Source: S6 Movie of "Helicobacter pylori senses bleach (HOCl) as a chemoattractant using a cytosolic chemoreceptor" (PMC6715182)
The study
The authors ask which chemicals are sensed by TlpD, a cytosolic chemoreceptor and one of four chemoreceptors in H. pylori. They combine assays on purified proteins with films of live bacteria swimming in different solutions, including the oxidant hypochlorous acid (HOCl).

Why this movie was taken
It shows a tlpD mutant (no TlpD; strain G27 background) mixed with PBS buffer, pH 7, with no test chemical added. It is the untreated partner of a movie of the same mutant in 1 mM HOCl. Single panel, brightfield, unlabelled cells, 20x objective, stage at 37°C. The methods give 30 s videos at 25 frames per second; no clock is printed, and about half of the file's frames are repeats, so the real time per frame is unsure. Scale bar 100 µm (printed as "100 uM"). The paper does not identify the large bright objects.

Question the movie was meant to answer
How do bacteria lacking TlpD swim in plain buffer, and how often do they reverse direction?

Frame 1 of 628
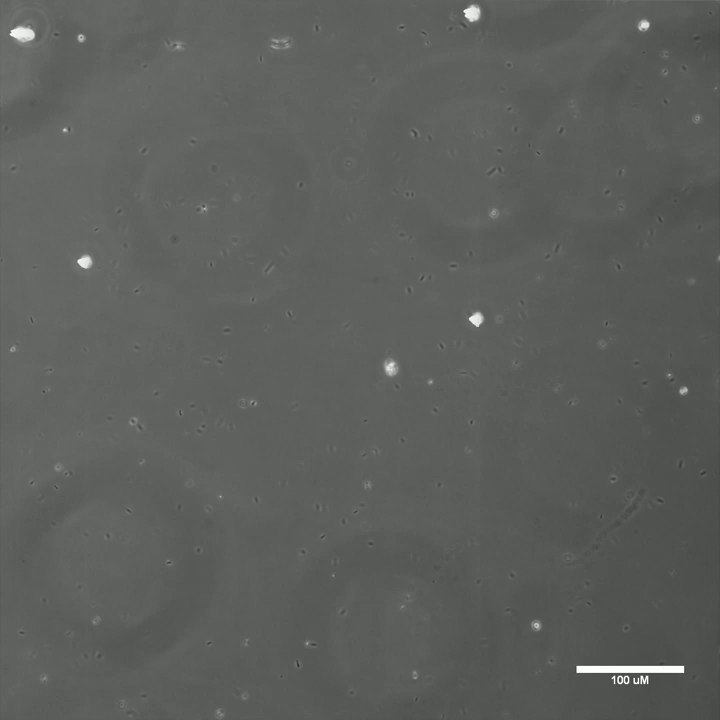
The field holds a scattered suspension of *Helicobacter pylori*, short rods a few micrometres long that normally swim with a tuft of sheathed flagella at one pole. Ion flow across the inner membrane powers the rotary motors. From other work, counterclockwise rotation is the default and pushes the cell forward, while CheY-P, made when receptors activate the kinase CheA, favours the clockwise rotation that makes the cell back up [PMC7834020]. Reversals therefore report on receptor signalling, although their frequency falls at both low and high CheY-P. These mutants lack the cytosolic receptor TlpD. They should keep TlpA and TlpB, while TlpC is reported not to be expressed in the G27 strain [PMC11237671], so they should still be able to signal and reverse. In neutral PBS with no test chemical, the movie sets the baseline against which the mutant's response to HOCl can be judged.

At this moment the cells are mostly single and point in many directions, with no obvious gathering around the large bright bodies, which are unidentified. Some rods are sharp and others blurred, so the population occupies several depths and can leave focus as it moves. Several rods look like parallel pairs; some could be dividing or touching cells, but one rod out of focus, or blended frames, could also look double. A single still cannot show who is swimming or reversing, so motility remains to be tested.

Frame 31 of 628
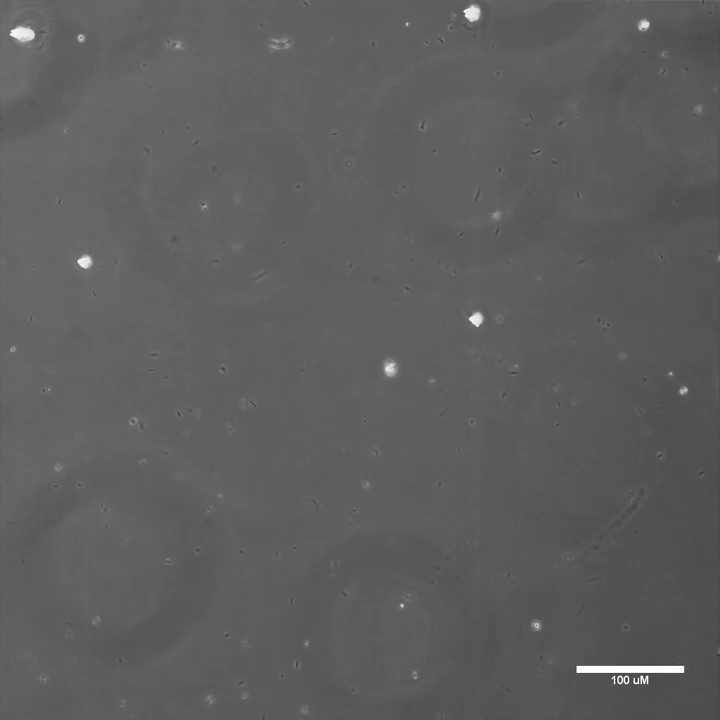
The cells are swimming: without TlpD, the flagellar motors still turn in plain buffer and drive much of the population. One rod near the unidentified angular body travels about 45 µm almost straight along its long axis, another covers roughly 25 µm while turning gradually, and several faster cells run 60-80 µm in the same 30 frames. Because neighbours take different directions past stationary bodies, bulk flow cannot explain this, and the steady progress is too directed for Brownian motion. The paths that bend all bend the same way, anticlockwise, as expected if the motors share one rotation sense and swim near the same glass wall.

Not every cell that stays put is idle. Above the angular body, one rod keeps its place but spins round an orbit about 5 µm across, once every 11-12 frames, so its motor is turning while the cell is probably held. Others truly keep still and may be stuck or unpowered.

No rod I followed backs up, which fits sustained runs with little CheY-P acting at the motor, but this short interval cannot give a reversal rate. A small round body traces a loop about 10 µm across, the opposite way to the rods.

The gradually turning rod started beside a small fixed cell and has now left it, so that pair was two neighbours rather than a dividing cell.

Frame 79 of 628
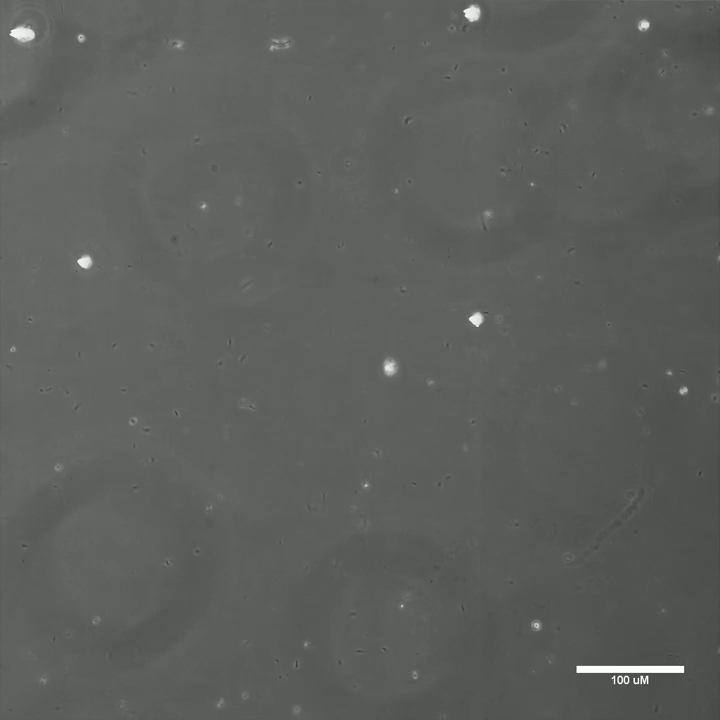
Powered swimming continues, and the cells differ in how they use it. A rod of ordinary length below the angular body travels about 58 µm over 40 frames at nearly constant pace along its long axis, as expected if its flagellar motors keep one rotation sense with no effective switch signal. A longer cell, about 10 µm, covers only about 30 µm over the whole interval, while its axis swings smoothly anticlockwise through roughly 40°. Such a long body diffuses rotationally slowly, so this looks like a propelled curved path; it is probably a filament or undivided cell slowed by extra drag. Most other bending rods curve in that same sense, so the turn is probably the ordinary effect of a nearby wall on a cell whose motor does not switch.

The round body beside it completes its loop and starts another in the same clockwise sense as before. This repetition makes random drift unlikely and suggests a tethered or surface-trapped bacterium, though it could be cargo pushed by one.

I see no clear reversal in these tracks, but brief ones could be missed, so the mutant's reversal rate remains open.

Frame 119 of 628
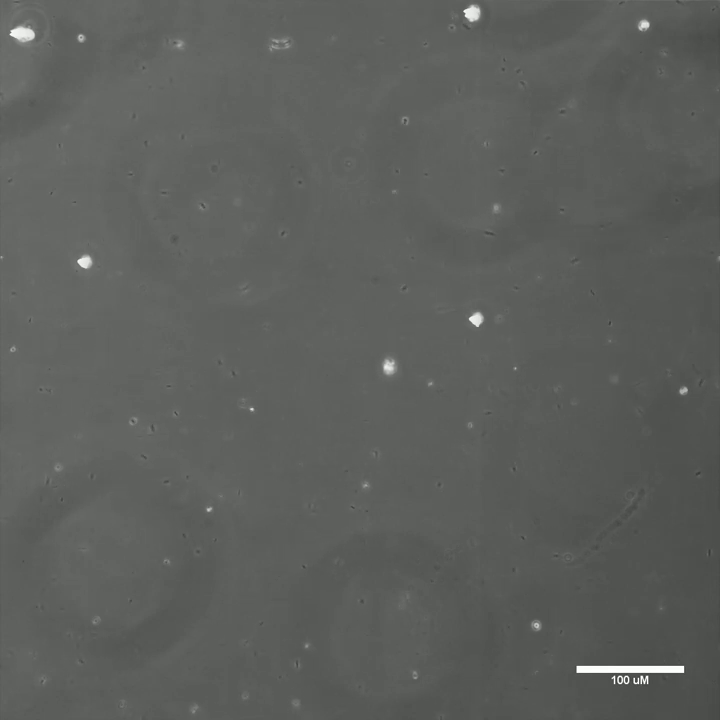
Most swimmers keep running, but the long cell now turns more than it travels. It advances only about 8 µm, nearly all of it early, while its axis keeps swinging anticlockwise through roughly 60°, ending in a near-pivot. Brownian rotation of so long a body should be far slower, so active motors probably still supply the torque. Nearly all the other rods that bend their paths turn the same way. From other work, wall drag steers *H. pylori* into circles whose sense depends on motor direction [PMC7834020], so the long cell is probably driven like its neighbours but held back by the glass. Its neighbour, the round body, completes another loop about 12 µm across in the opposite sense, which argues against one shared eddy turning both.

Two ordinary rods nearby stay within a few micrometres throughout, so they are probably stuck or unpowered and should not count toward swimming or reversal rates. Farther off, above the angular body, the orbiting rod spins more than three times without leaving its place, so holding position alone does not mean a dead motor.

No traceable cell clearly backs up. Pivoting is not evidence of a motor switch, so the mutant's reversal frequency remains unresolved.

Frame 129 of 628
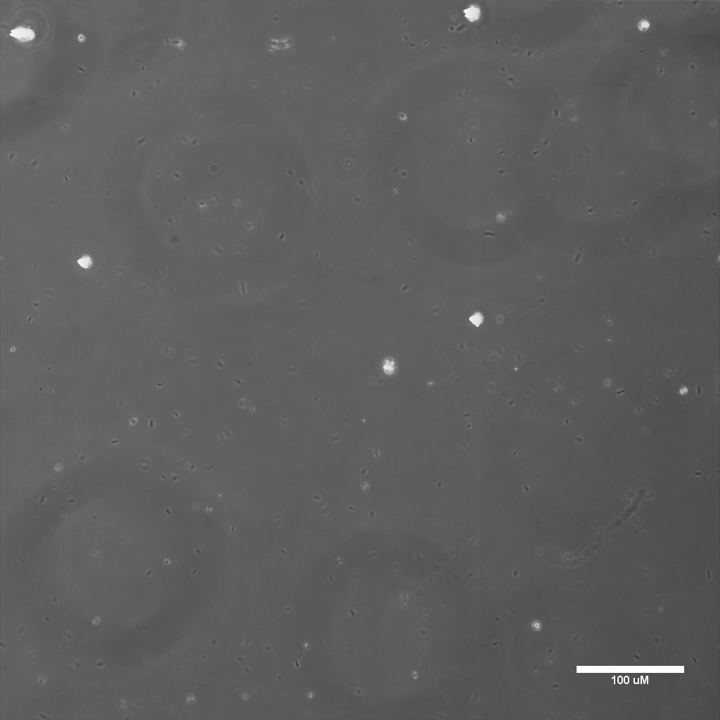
Smooth runs resume beside cells that go nowhere, so the tlpD mutant's motors still push hard in plain buffer. Above and to the right of the angular body, one rod covers about 26 µm and its neighbour about 37 µm on a slightly different heading. A third runs about 27 µm, veering away from both. All three keep a forward course, as expected with little CheY-P at the motor. Their headings share a direction, but rods among them stay fixed, so simple drift is an unlikely explanation, unless those rods are stuck to the glass.

Another rod swings its axis through nearly a quarter turn while shifting only about 6 µm, probably because it is held at the surface. The long cell has almost stopped pivoting, while the round body continues along part of an arc.

The sudden abundance of faint cells is an image-encoding refresh, not recruitment. Earlier frames therefore hid some swimmers, so the absence of visible reversals still gives no rate.

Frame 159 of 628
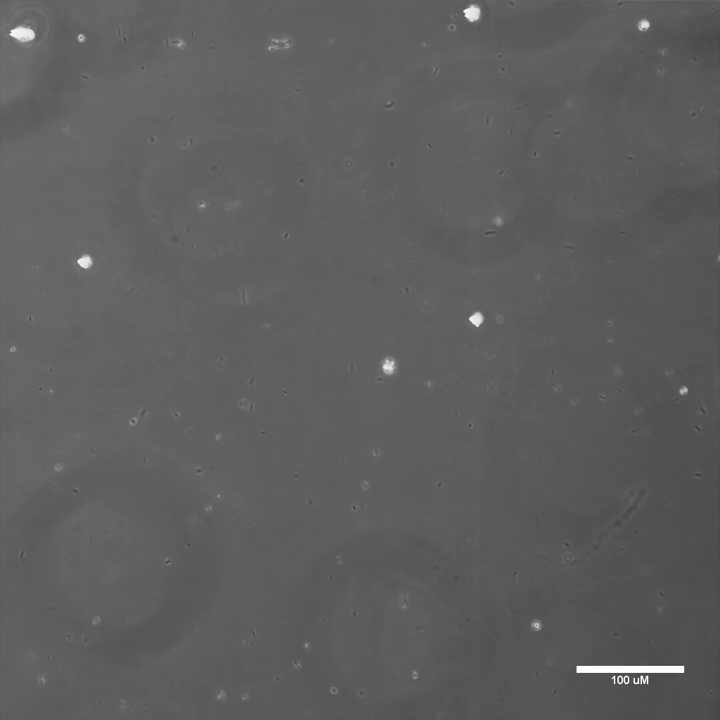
One mutant clearly reverses, so losing TlpD does not abolish motor switching. Well to the right of the angular body and below it, a rod swims forward about 26 µm in 12 frames, then backs up about 13 µm along nearly the same line over the next 12 without turning its body, and near the end moves forward again. The backward leg goes at about half the forward pace, as expected from other work in which *H. pylori* swims faster with its flagella behind than in front [PMC7834020]. A transient rise in CheY-P, perhaps from the remaining receptors, would explain it; a bump or spontaneous switch is possible.

Long runs without a switch remain the rule. To the right of the angular body, another rod aligned with its path keeps one heading for about 70 µm, passing rods that stay put, as expected with little CheY-P bound.

Farther up, to the right of the long cell, another rod swings anticlockwise through roughly 100° while shifting only about 11 µm. The round body completes one more circle, about 11 µm across, the opposite way. Opposed, persistent rotations suggest local propulsion, probably shaped by drag from the glass. The long cell is now almost parked, tilting slightly.

The loss of faint cells is probably encoding, not stalling or death. One reversal is not yet a population rate.

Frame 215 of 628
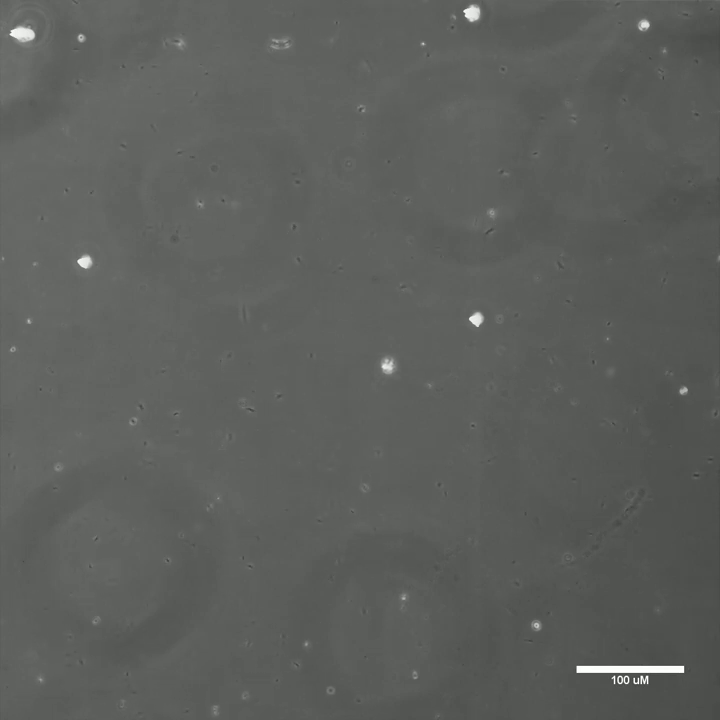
Straight running and confined turning persist together, so motors in the tlpD mutant can sustain thrust in plain buffer without a visible switch. Well above the angular body, one rod swims along its long axis for about 80 µm until it nears the round body, bending only gently and keeping an almost even pace past rods that stay put. It then becomes faint, probably leaving focus. This fits little effective CheY-P at its motor during the run. A smaller rod makes only about 27 µm, slowly but steadily one way; weak propulsion is likely, though drift is possible.

The long cell tilts about another 30° almost in place, mostly midway through the interval, so it was paused rather than parked; intermittent sticking to the glass could explain this. The round body completes slightly more than one circle, still opposite in sense to the long cell, which supports local propulsion over shared flow. No traceable cell backs up, but faint swimmers and sparse sampling still preclude a reversal rate.

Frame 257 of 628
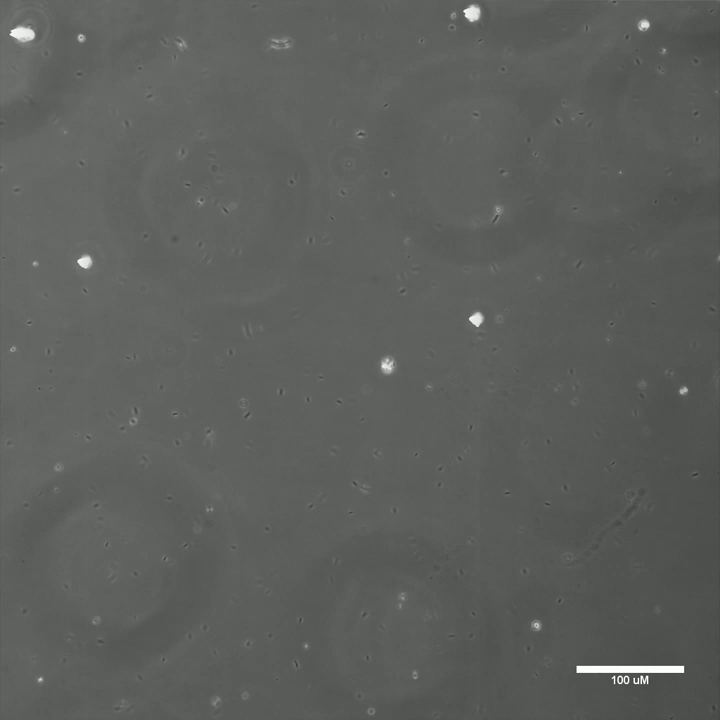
The long cell advances again after pivoting in place, and it is still going forward. It shifts about 13 µm, mostly in a short burst midway, steepens by roughly 25°, then pauses. The direction of travel lies close to its long axis, which suggests flagellar propulsion after partial release from the surface, though a motor restart is possible. Its axis has swung slowly and continuously anticlockwise by about 165° since its first run, so I can tell which pole leads: the burst is led by the same pole as that run, opposite in heading only because the cell has turned round. This is steering rather than a reversal.

During the burst it overlaps the round body, which nevertheless completes its circle, about 13 µm across, in its usual sense. The body is therefore probably not tethered to the long cell, and may lie at another depth.

To the right, a rod swings through roughly 100° while advancing about 17 µm along a shallow arc, and another farther up creeps about 23 µm. Both fit slow forward swimming without an obvious switch, while nearby rods remain fixed. The newly visible faint cells again reflect an encoding refresh, so the reversal rate stays unresolved.

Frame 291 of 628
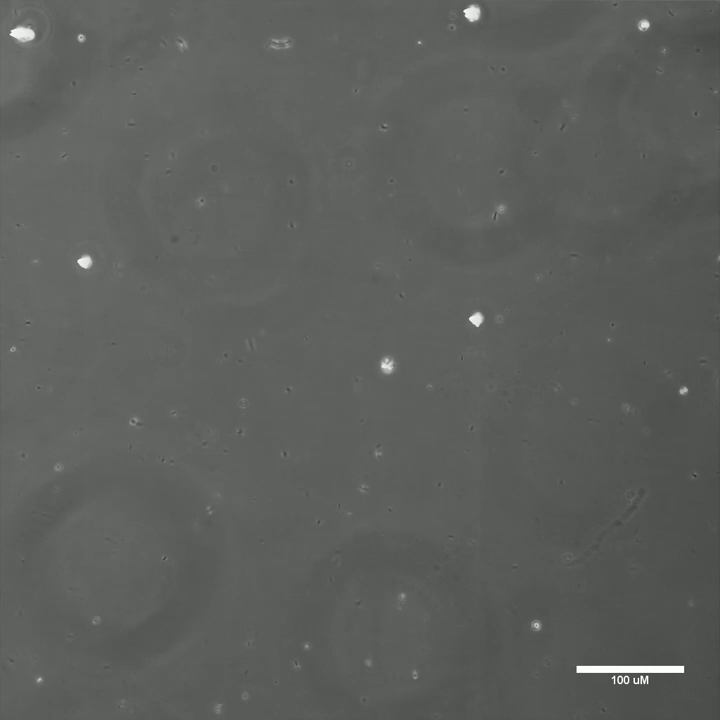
The surface-associated cells have returned to confined turning, each keeping its own sense of rotation. To the right of the long cell, an ordinary rod swings its axis steadily through roughly 130° while shifting only about 10 µm, opposite in sense to the round body, which completes another circle about 10 µm across. From other work, *H. pylori* pushed from behind circles one way near a wall and, after its motor switches, the other way [PMC7834020]. Every other in-focus swimmer I can trace that bends clearly here turns the same way as the rod, so their motors probably share one rotation sense near one wall. The out-of-focus round body is then more likely near the opposite wall than running its motor backwards, though the movie does not show its depth. The unchanged senses argue against a lasting switch.

The long cell's centre hardly moves and it tilts only 10-15°, as expected if its last burst was an intermittent release from the glass. Farther up, another rod creeps about 23 µm one way without backing up, probably swimming weakly. Stationary neighbours again argue against bulk flow.

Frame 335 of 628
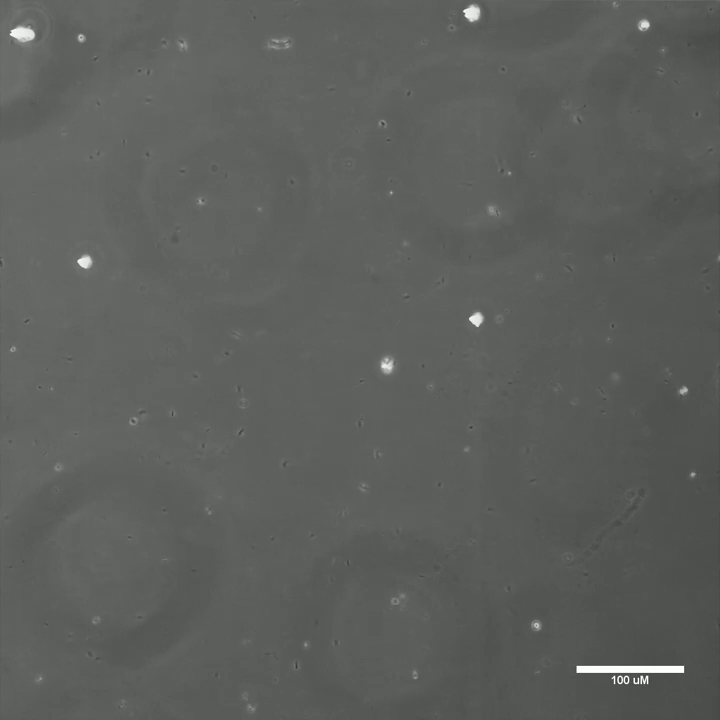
Cells near the surface keep turning on the spot, and the round body still holds one sense of rotation, as expected if whatever drives it has not switched for long. It covers most of another circle, now about 14-17 µm across, wider than before, so its tether or the drag on it is probably not fixed. The long cell stays within a few micrometres but tilts past upright to lean the other way. The round body overlaps it, so I cannot time that swing.

To the right of and below the pair, the slowly circling rod swings through roughly another 140°, anticlockwise, while shifting only about 12 µm. Above the angular body, the rod that never leaves its place orbits nearly four times in that same sense. A motor that switched for long would be expected to turn such a cell the other way, and neither does. The free swimmers agree: every one I can trace that bends clearly turns anticlockwise.

Farther up, the fixed rods stay fixed, and I see none released into a run. Their stillness beside spinning and running cells points to adhesion or a lack of thrust rather than to a change in the buffer.

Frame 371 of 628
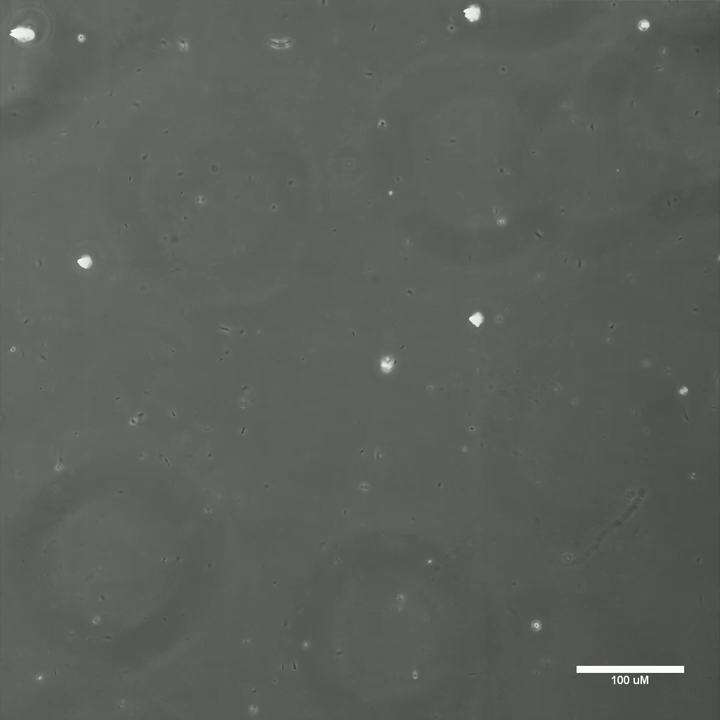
The round body's circling has slowed sharply, so whatever drives it is losing thrust or meeting more drag. It shifts about 13 µm along an open arc and completes no circle. It also moves clear of the long cell, whose faint outline stays behind, which further weakens any idea that the two are joined. A fixed tether now looks less likely; slipping at the glass or a weakening motor could explain the change.

Below and right of it, an ordinary rod still turns steadily, swinging its axis through about 140° while moving only about 10 µm. If motors drive it, holding one sense of rotation argues against a lasting switch. Another rod passes the round body and continues away, covering about 36 µm in the last 18 frames, aligned with its gently varying path. It does not back up, consistent with little effective CheY-P at the motor. Fixed neighbours show that thrust still differs between cells or is masked by adhesion, and this one short run cannot give a reversal rate.

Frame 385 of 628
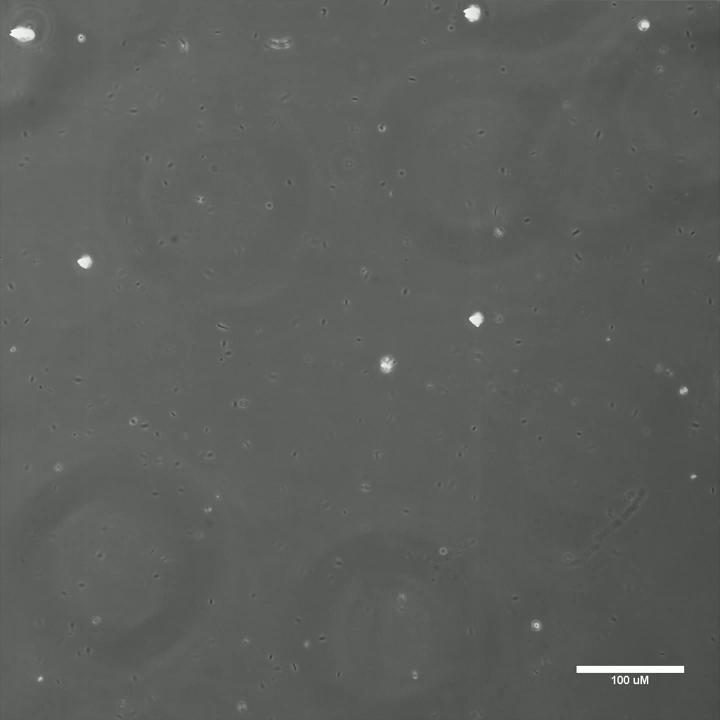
Forward swimming continues without TlpD. Three rods advance along steady courses on different headings: one above the round body covers about 28 µm, and two below it, near the bright clump, cover about 30 and 39 µm, the faster one bending gently. Each stays roughly aligned with its path and keeps moving forward at every sampled moment, as expected if its flagellar motors hold one rotation sense with little effective CheY-P. Nearby rods only jitter in place, so fluid drift is an unlikely cause.

The round body travels about 10 µm along a shallow arc, leaving the long cell's faint outline behind. That is a quicker net pace than in the last interval, so its slowdown was not a lasting loss of thrust. Its more open path again fits changing contact with the glass better than a fixed tether.

The late burst of faint cells is another encoding refresh, not recruitment. Three short runs without a reversal still give no population rate.

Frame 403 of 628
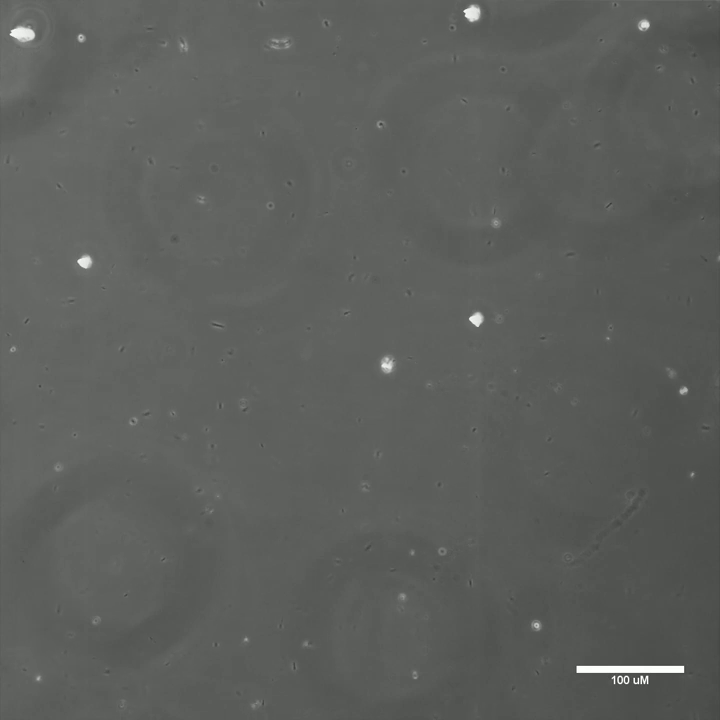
Straight swimming continues without TlpD, and the clearest run so far for its duration adds to the picture of motors holding one rotation sense. Well above and left of the round body, a rod travels about 50 µm in 18 frames, aligned with its path and never backing up. Another, left of the angular body, covers about 42 µm on a different heading. It appears to pass a defocused, slowly creeping pair without turning back, although the overlap makes its identity there only probable. Both tracks fit little effective CheY-P at the motor. Nearby rods, including an elongated one farther left, merely jitter in place, so thrust or adhesion still differs between cells.

The round body bends its open path back into roughly half a loop, about 10 µm across. Its turning can therefore tighten again after loosening, as expected if contact with the glass keeps changing, though varying thrust is possible.

No traceable cell reverses, but a few selected runs still cannot give a rate.

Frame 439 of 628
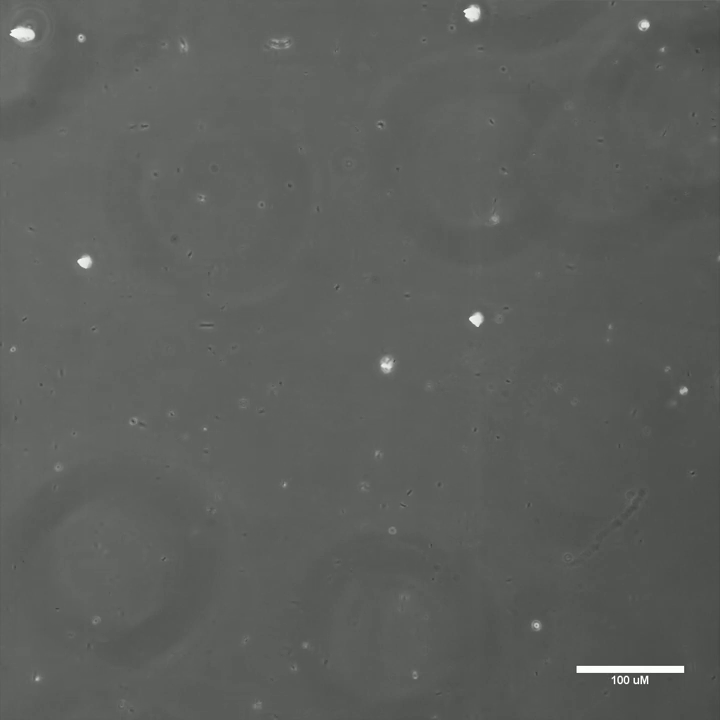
Two swimmers now pass close to each other without turning back, consistent with tlpD mutant motors holding one rotation sense with little effective CheY-P. Below the bright clump, one rod runs about 41 µm in 24 frames and another about 30 µm in 12. Each stays aligned with its own heading as their paths converge.

A second small round body, farther below the clump, travels about 50 µm along a gently bending path. Such steady travel past fixed rods suggests a propelled bacterium, seen out of focus or end-on, although a coccoid cell or pushed cargo is possible. This makes a bacterial identity likelier for the circling body too, which meanwhile nearly closes a loop about 12 µm across. Its repeated return to tight circling fits variable surface contact.

The elongated rod farther left, which I said merely jittered, creeps steadily about 10 µm along its axis, so it is probably weakly propelled. No followed cell clearly reverses, but the rate remains unmeasured.

